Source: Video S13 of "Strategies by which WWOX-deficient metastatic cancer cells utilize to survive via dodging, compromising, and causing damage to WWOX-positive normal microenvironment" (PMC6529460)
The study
The authors ask how the tumour suppressor protein WWOX affects cell behaviour. They seed two cell populations in the two reservoirs of a culture insert, remove the insert to leave a cell-free gap of about 500 µm, and film both sides by time-lapse microscopy.

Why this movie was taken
It pairs a human cancer line lacking WWOX, MDA-MB-435s (called breast cancer cells by the authors), with wild-type mouse embryonic fibroblasts (MEF), which have WWOX. The view is a single greyscale transmitted-light panel with no fluorescent marker evident. One population is on the left of the gap and the other on the right. The legend does not say which is which; in the paper's similar movies the WWOX-negative cells are usually on the left. The frame interval is not given for this movie (10 min in several others), and neither is the serum condition. Scale bar 200 µm.

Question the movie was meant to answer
How do the cells of each population move, and what happens to their shape and condition over time, when the two populations face each other across a gap?

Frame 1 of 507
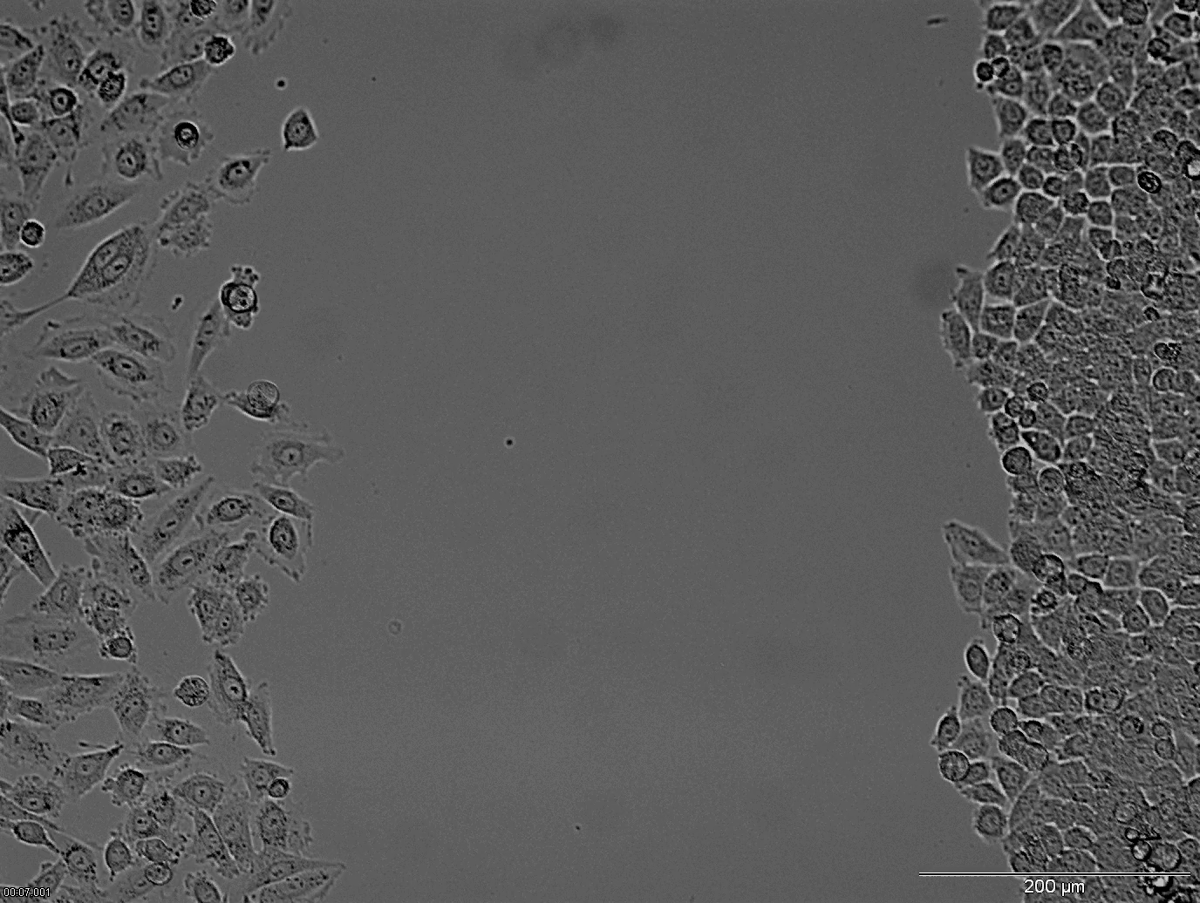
Two adherent cell populations face each other across bare substrate, and the experiment probes how each moves and fares with the other nearby. Removing an insert gives edge cells free space. Adherent cells generally respond by extending actin-driven lamellipodia, gripping the substrate through integrins and pulling forward, while cell contacts determine whether they advance as a sheet or singly. WWOX is a tumour suppressor linked to stress and death signalling, so its absence from one side may alter migration, recognition or survival, perhaps through secreted signals before any contact.

At the start, neither population has colonised the roughly 470 µm gap. The left cells are well spread, spindle-shaped to polygonal, with clear nuclei and nucleoli and thin, ragged margins. They are loosely packed, and a few front cells sit apart with protrusions into the gap, suggesting individual motility. Scattered round cells among them could be mitotic, poorly attached or dying. The right cells are smaller and crowded into a dense, cobblestone-like sheet, with only some edge cells spreading outward.

The left cells are probably MDA-MB-435s, a line since traced to melanoma (PMC5762610), and the right cells MEF. Wild-type MEF form similar crowded, cobblestone-like sheets in this study's other films, which agrees with the paper's left-right convention; shape supports the assignment but does not prove it.

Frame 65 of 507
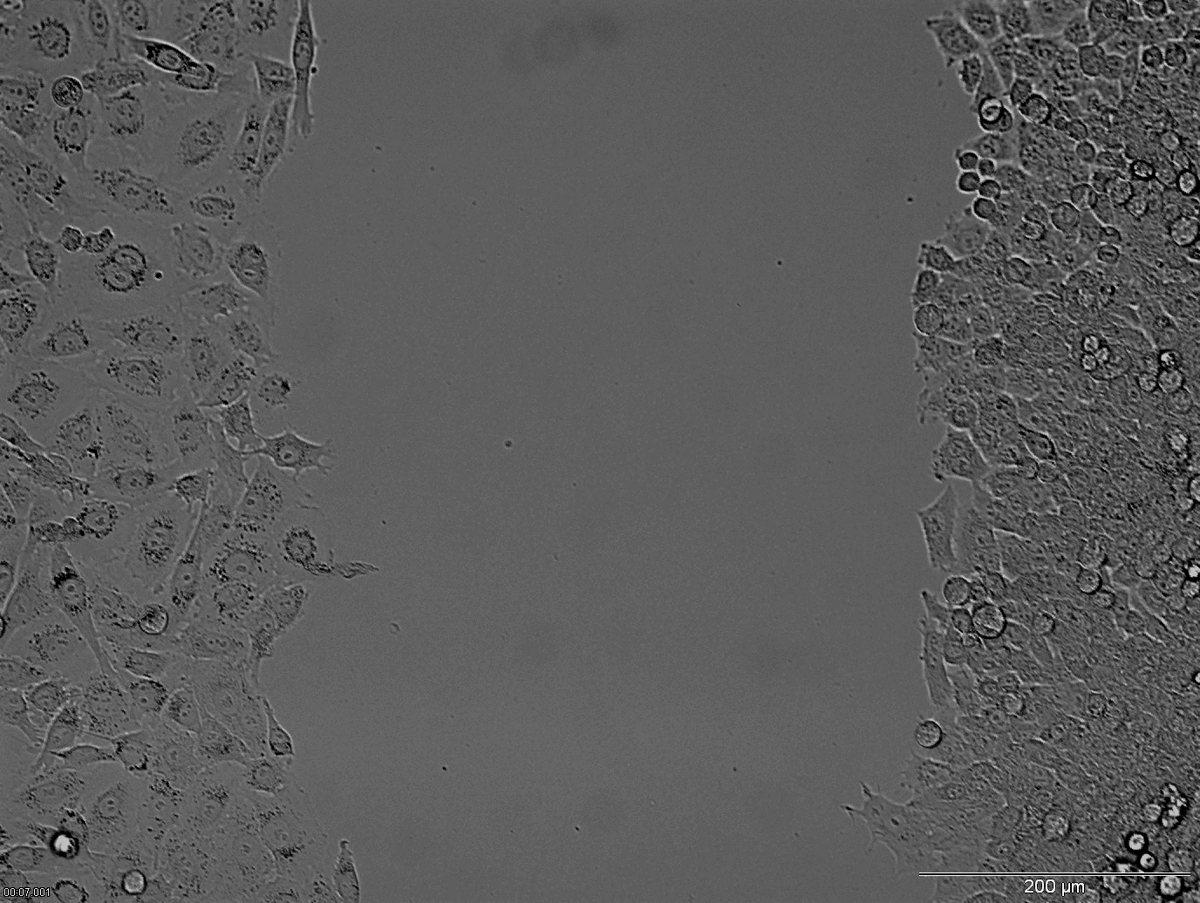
Both populations first flatten onto the substrate, and the right one then advances as a connected front. Most of the flattening comes early. Left cells enlarge into thin, broad lamellae and close many of the spaces between them, probably through integrin adhesion and actin-driven spreading, yet apart from a few protrusions their edge gains only about 10–20 µm. One edge cell sends a long protrusion into the gap, then pulls it back, so protrusion without lasting traction or polarity gives little net travel. Dark granules become clearer around left nuclei; they could be vesicles, lipid droplets or mitochondria, partly exposed by cell thinning.

The right sheet advances roughly 20–45 µm while staying connected, most low in the sheet, where one edge cell forms a broad, ragged lamella. Crowding probably helps push it outward. Bright, round cells on and within it may be dividing, shed or dying. On the left, a round edge cell later spreads, so rounding there was not always death. Neither side has made contact.

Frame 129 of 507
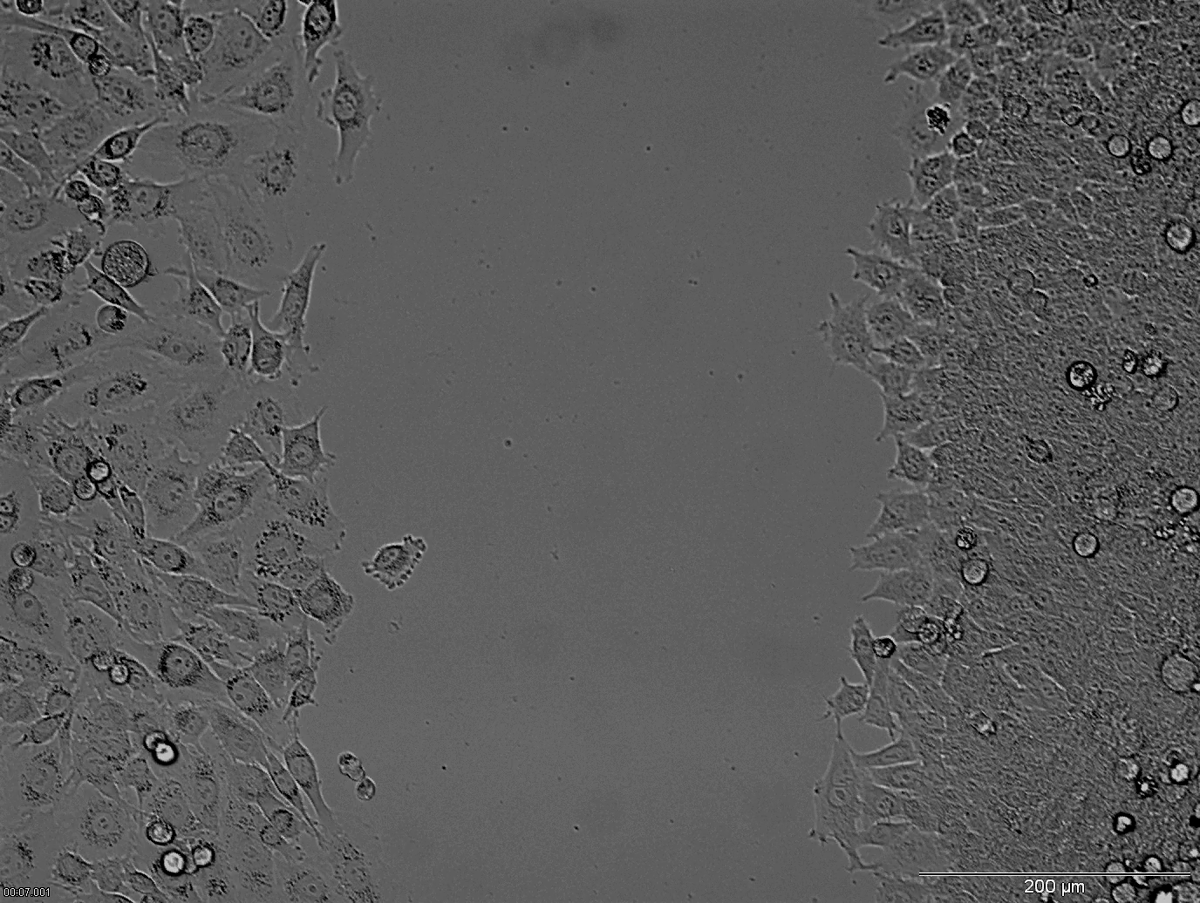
The right population keeps invading as a connected sheet, while left cells move mostly as individuals. The right front gains roughly another 40–55 µm. Its edge cells become broad and pointed, probably pulling on the substrate with lamellipodia while cell contacts transmit force rearward. Many round edge cells disappear from view as the sheet flattens, so much of the early rounding there was probably incomplete spreading. One dark, shrunken cell at the upper edge may be dying.

Left cells advance less, and unevenly. The edge cell with the folded protrusion pulls it in and compacts, while another holds a long protrusion for much of the interval before retracting. A ruffled cell leaves the edge and apparently travels along the front, briefly touching a neighbour, rather than crossing the gap: motile, but not steered toward the other side. A large left cell, apparently binucleate, rounds up; this could be mitosis or stress. Because the populations remain about 350 µm apart, contact cannot explain these behaviours.

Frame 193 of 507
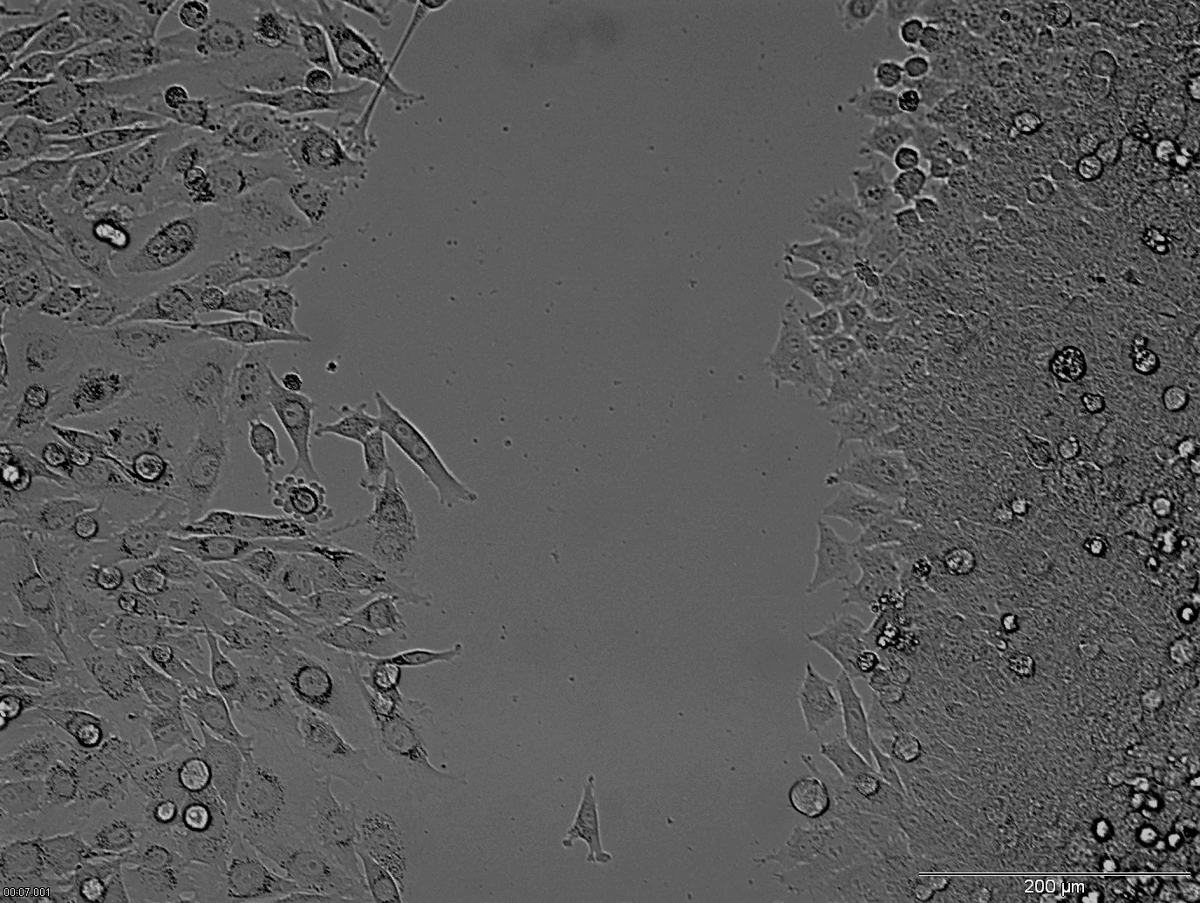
The left population now moves outward more effectively, still as loosely connected individuals, while right edge cells divide as their sheet advances. Many left cells elongate toward the gap, and the middle and lower front gains roughly 40–60 µm, while part of the upper front hardly moves. The stronger polarity probably gives protrusions lasting traction. The earlier ruffled cell becomes a spindle, follows the edge and finally seems to round up. A small cell that was round at the lower edge spreads, touches that spindle, then ruffles and travels over 100 µm into open space, so left cells can cross without neighbours.

One left spindle cell rounds up, then spindle-shaped cells spread from the same place, which suggests division. A rounded cell ringed by lobes could be blebbing toward death or respreading; other left cells' recovery argues against assuming death.

The right sheet stays connected and advances about 20–45 µm, least near the top. There, several edge cells round up, some showing a bar-like metaphase plate, and split into pairs within about three to five frames, so the rounding is mitotic and adds cells at the front. A broad lower-edge cell also rounds up. The two populations have not touched, so any influence between them would have to be at a distance.

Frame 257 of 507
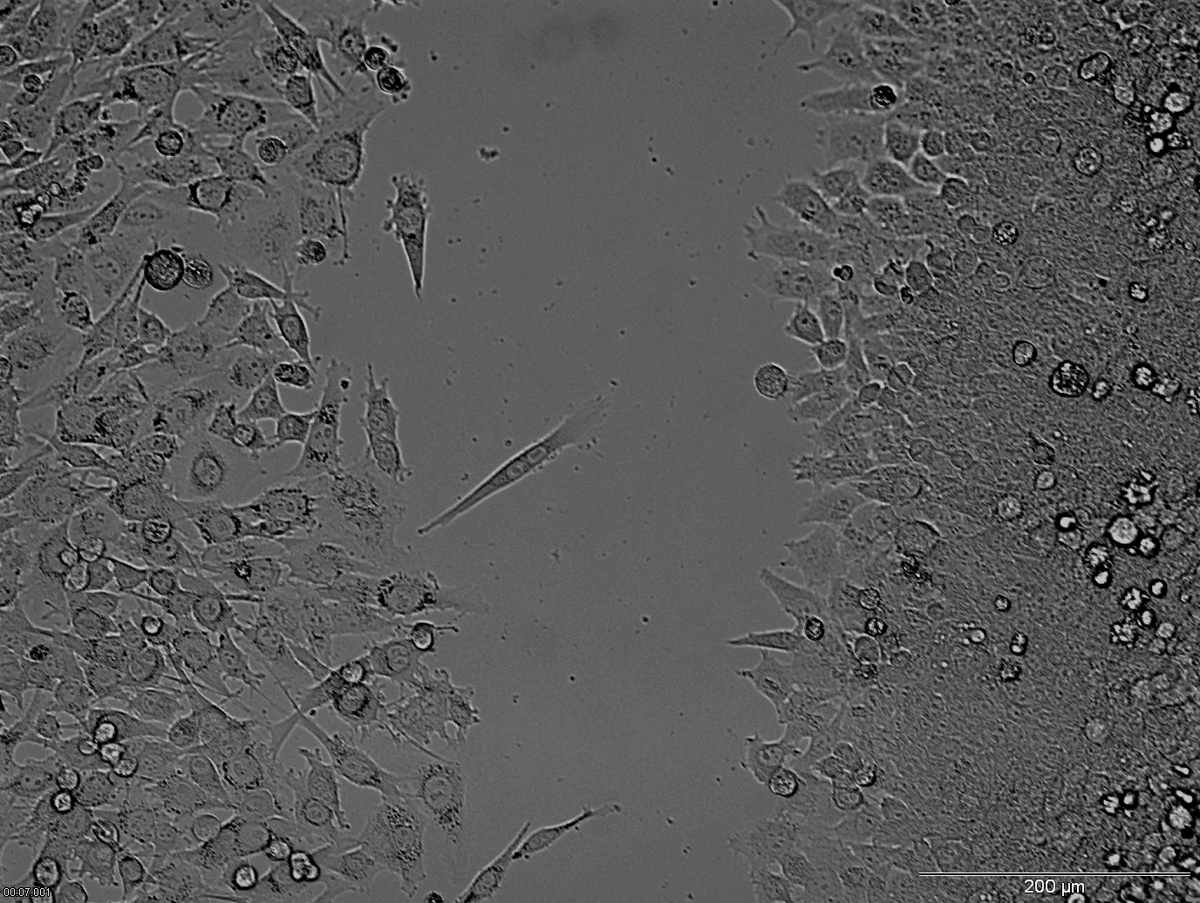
The left population now sheds more cells into the gap while its main margin gains only about 10–30 µm and partly stalls, so individual escape outpaces advance of the group. One front spindle cell, which carries two nuclei, pulls free of its tethering neighbours, shortens, then re-elongates with its broad end turned toward the upper right population. This fits release of rear adhesion followed by repolarisation; one turn does not show guidance. Its two nuclei suggest an earlier division that failed to complete cytokinesis, or a cell fusion. Another escapee mostly moves along the edge, stretching and then shortening. The lone lower cell leaves view, and two spindles later occupy that region, so its fate is unknown.

The lobed round cell apparently respreads, weakening the death reading. Small round cells nearby also spread, and the left side looks more crowded with smaller cells, probably through division. A large cell with a lobed or multiple nuclei contracts beside another round cell: mitosis or stress.

The right sheet gains roughly 20–40 µm in most places and about 60 µm at its lagging top, where round cells, several of them newly divided, flatten into pointed leaders. Round cells cluster on the sheet, probably loosely attached or shed. No contact has occurred.

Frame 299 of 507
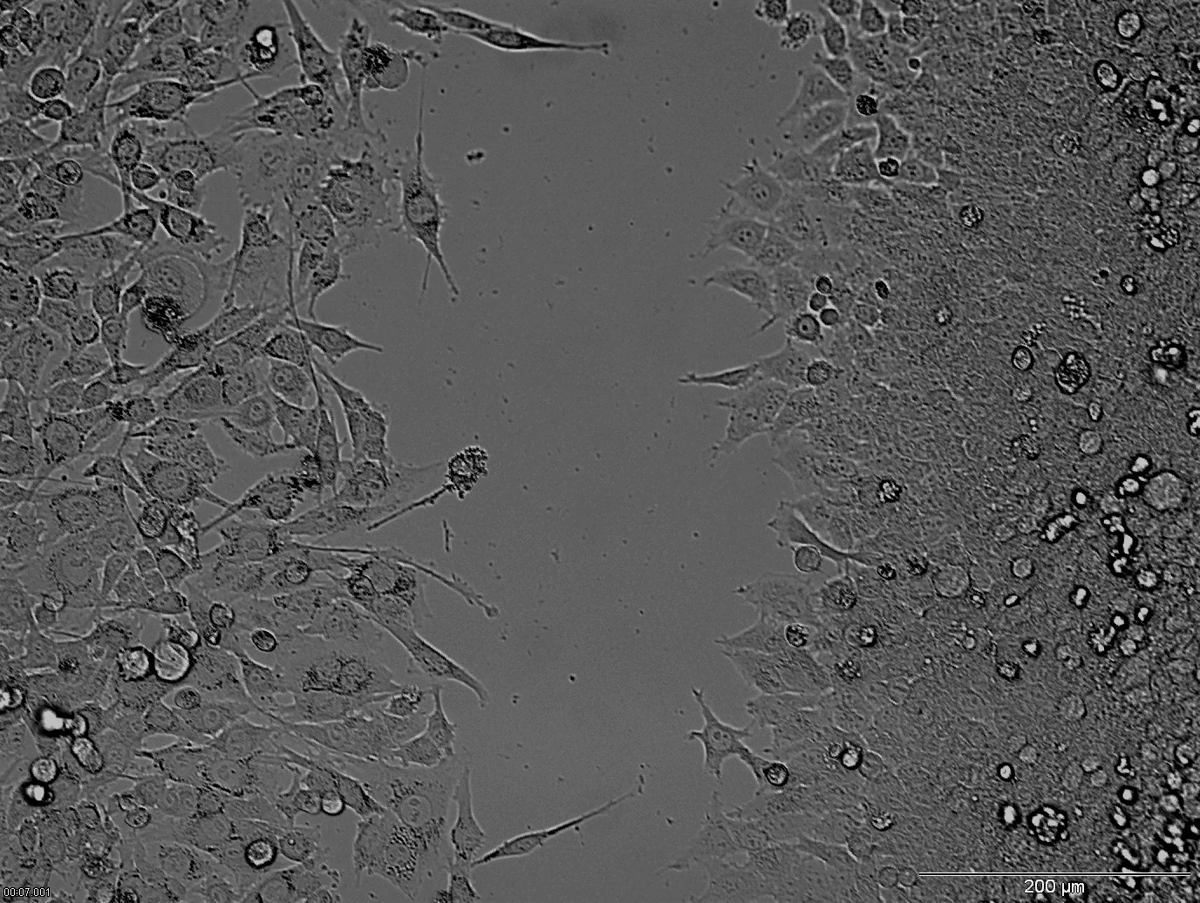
A left cell that had wandered into the gap now seems to be dying, and it had touched no right cell. This binucleate spindle stays stretched for most of the interval, tip bending toward the right sheet. Then, within a single frame, it collapses into a small, knobbly, blebbed body, trailing a beaded tail back toward its own population. Actomyosin contraction after adhesion failure, with membrane blebbing as in apoptosis, would explain this, and a binucleate cell may be more prone to it. Earlier lobed cells respread, so recovery remains possible, and a single event cannot show that the right cells caused it.

Deeper in the left population, the large long-rounded cell gives way to a dark, clumped body beside a very flat cell, perhaps death of one and respreading of the other. New spindles enter from above and a lower one stretches nearer the right sheet, but the main left margin hardly advances.

The right sheet gains roughly 10–40 µm, with pointed or star-shaped leaders still attached behind.

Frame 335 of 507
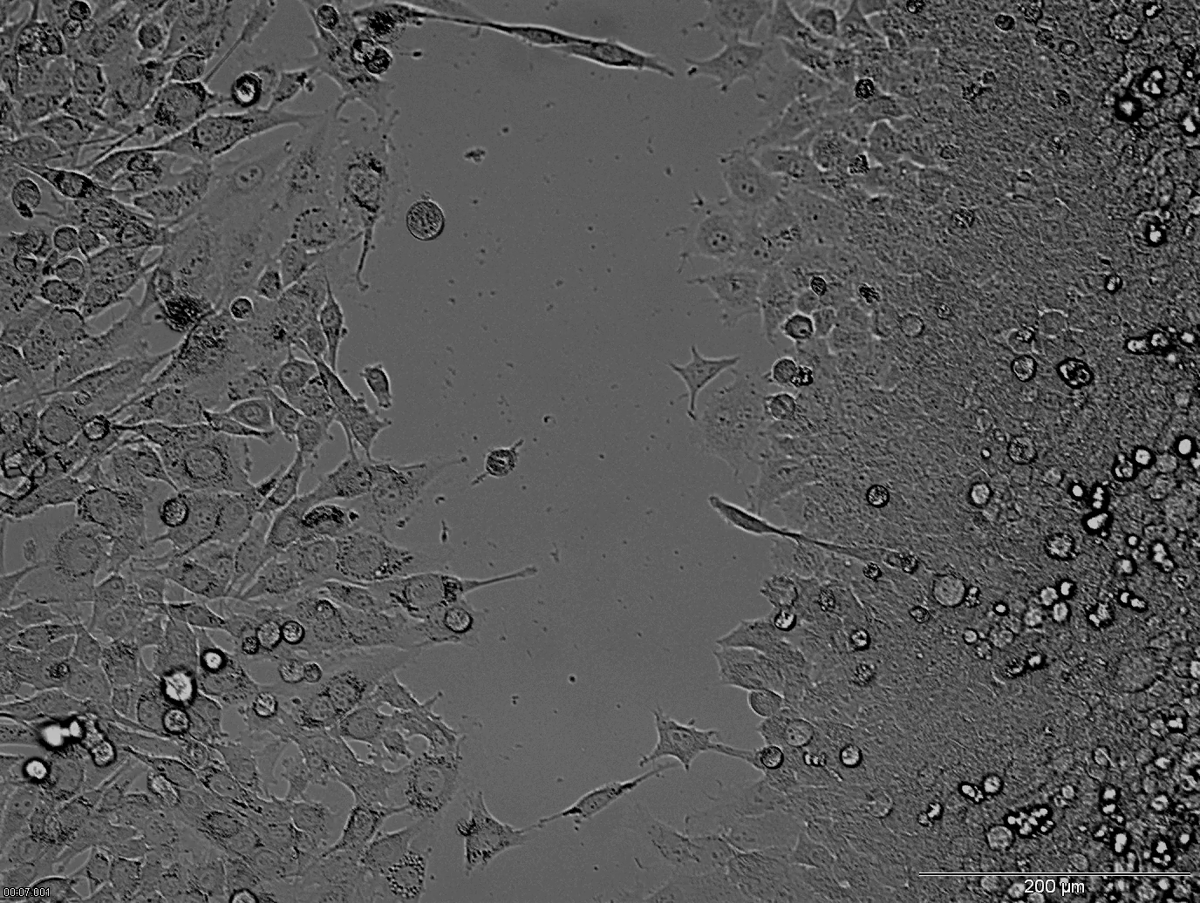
The gap is now bridged by individual cells from both sides, and one pair seems to make first contact. Low in the gap, the left spindle shortens while keeping its tip extended, and a star-shaped right leader advances roughly 30 µm, still tethered by a thin strand, until their processes meet. Neither cell rounds up or clearly recoils so far. Near the top, a left spindle chain reaches to within about 10 µm of a right leader.

The left cell that collapsed shrinks further and its beaded tail breaks up without respreading, which strengthens the death reading. The upper left escapee quickly retracts into a smooth sphere and stays round without dividing, perhaps in prolonged mitosis or poorly attached; it lacks obvious blebs.

The left margin again gains little, apart from one long protrusion and a small cell breaking away. The right sheet advances mainly at the top and stalls lower down. One of its star-shaped leaders now appears detached, so right cells can also leave the sheet.

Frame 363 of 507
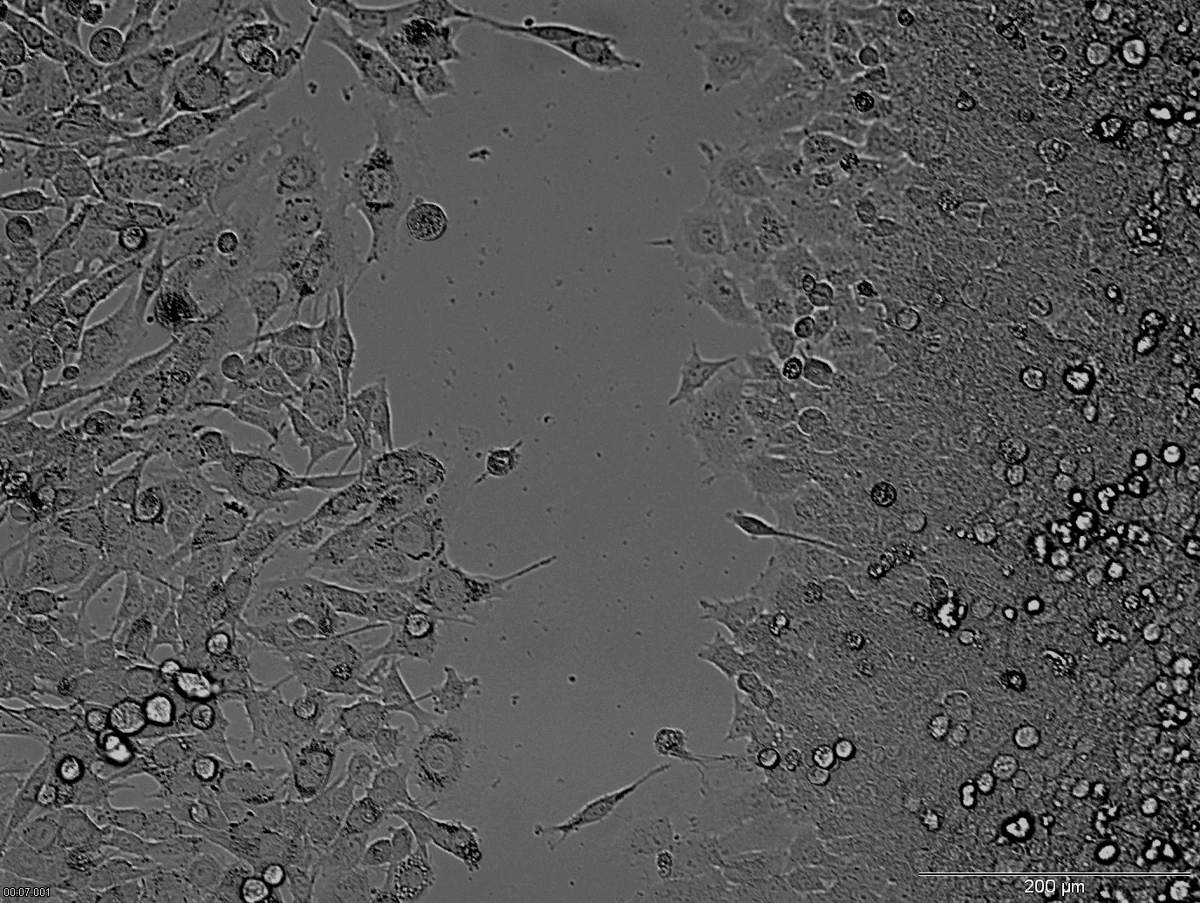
Two contacts between the populations now end in opposite ways: low in the gap the right cell collapses and the left survives, while near the top the left cell recoils and the right survives. After the low spindle and the star-shaped right leader meet, the leader pulls in its arms within about two frames and becomes a small round body on thin retraction fibres, still unspread at the end. The spindle's tip stays stuck to it and shifts it about 20 µm before letting go. Loss of adhesion with actomyosin contraction would do this. It could be contact repulsion, early death or mitotic rounding, and a single case cannot show that contact caused it. The spindle stays spread, briefly broadens, then re-elongates slightly farther back.

Near the top, the left spindle chain probes close to a right leader, then its tip meets the leader's edge for about two frames. The tip at once lets go on a thin strand and the spindle snaps back about 30 µm, while the leader stays spread. The timing suits contact-triggered retraction, as in contact inhibition of locomotion, but release under rear tension would look similar.

Left escapees also fall back: the small breakaway cell rejoins the margin and a lower edge cell contracts toward its group. The collapsed left cell never respreads. The right sheet gains at most about 20 µm and catches up with its detached star-shaped leader.

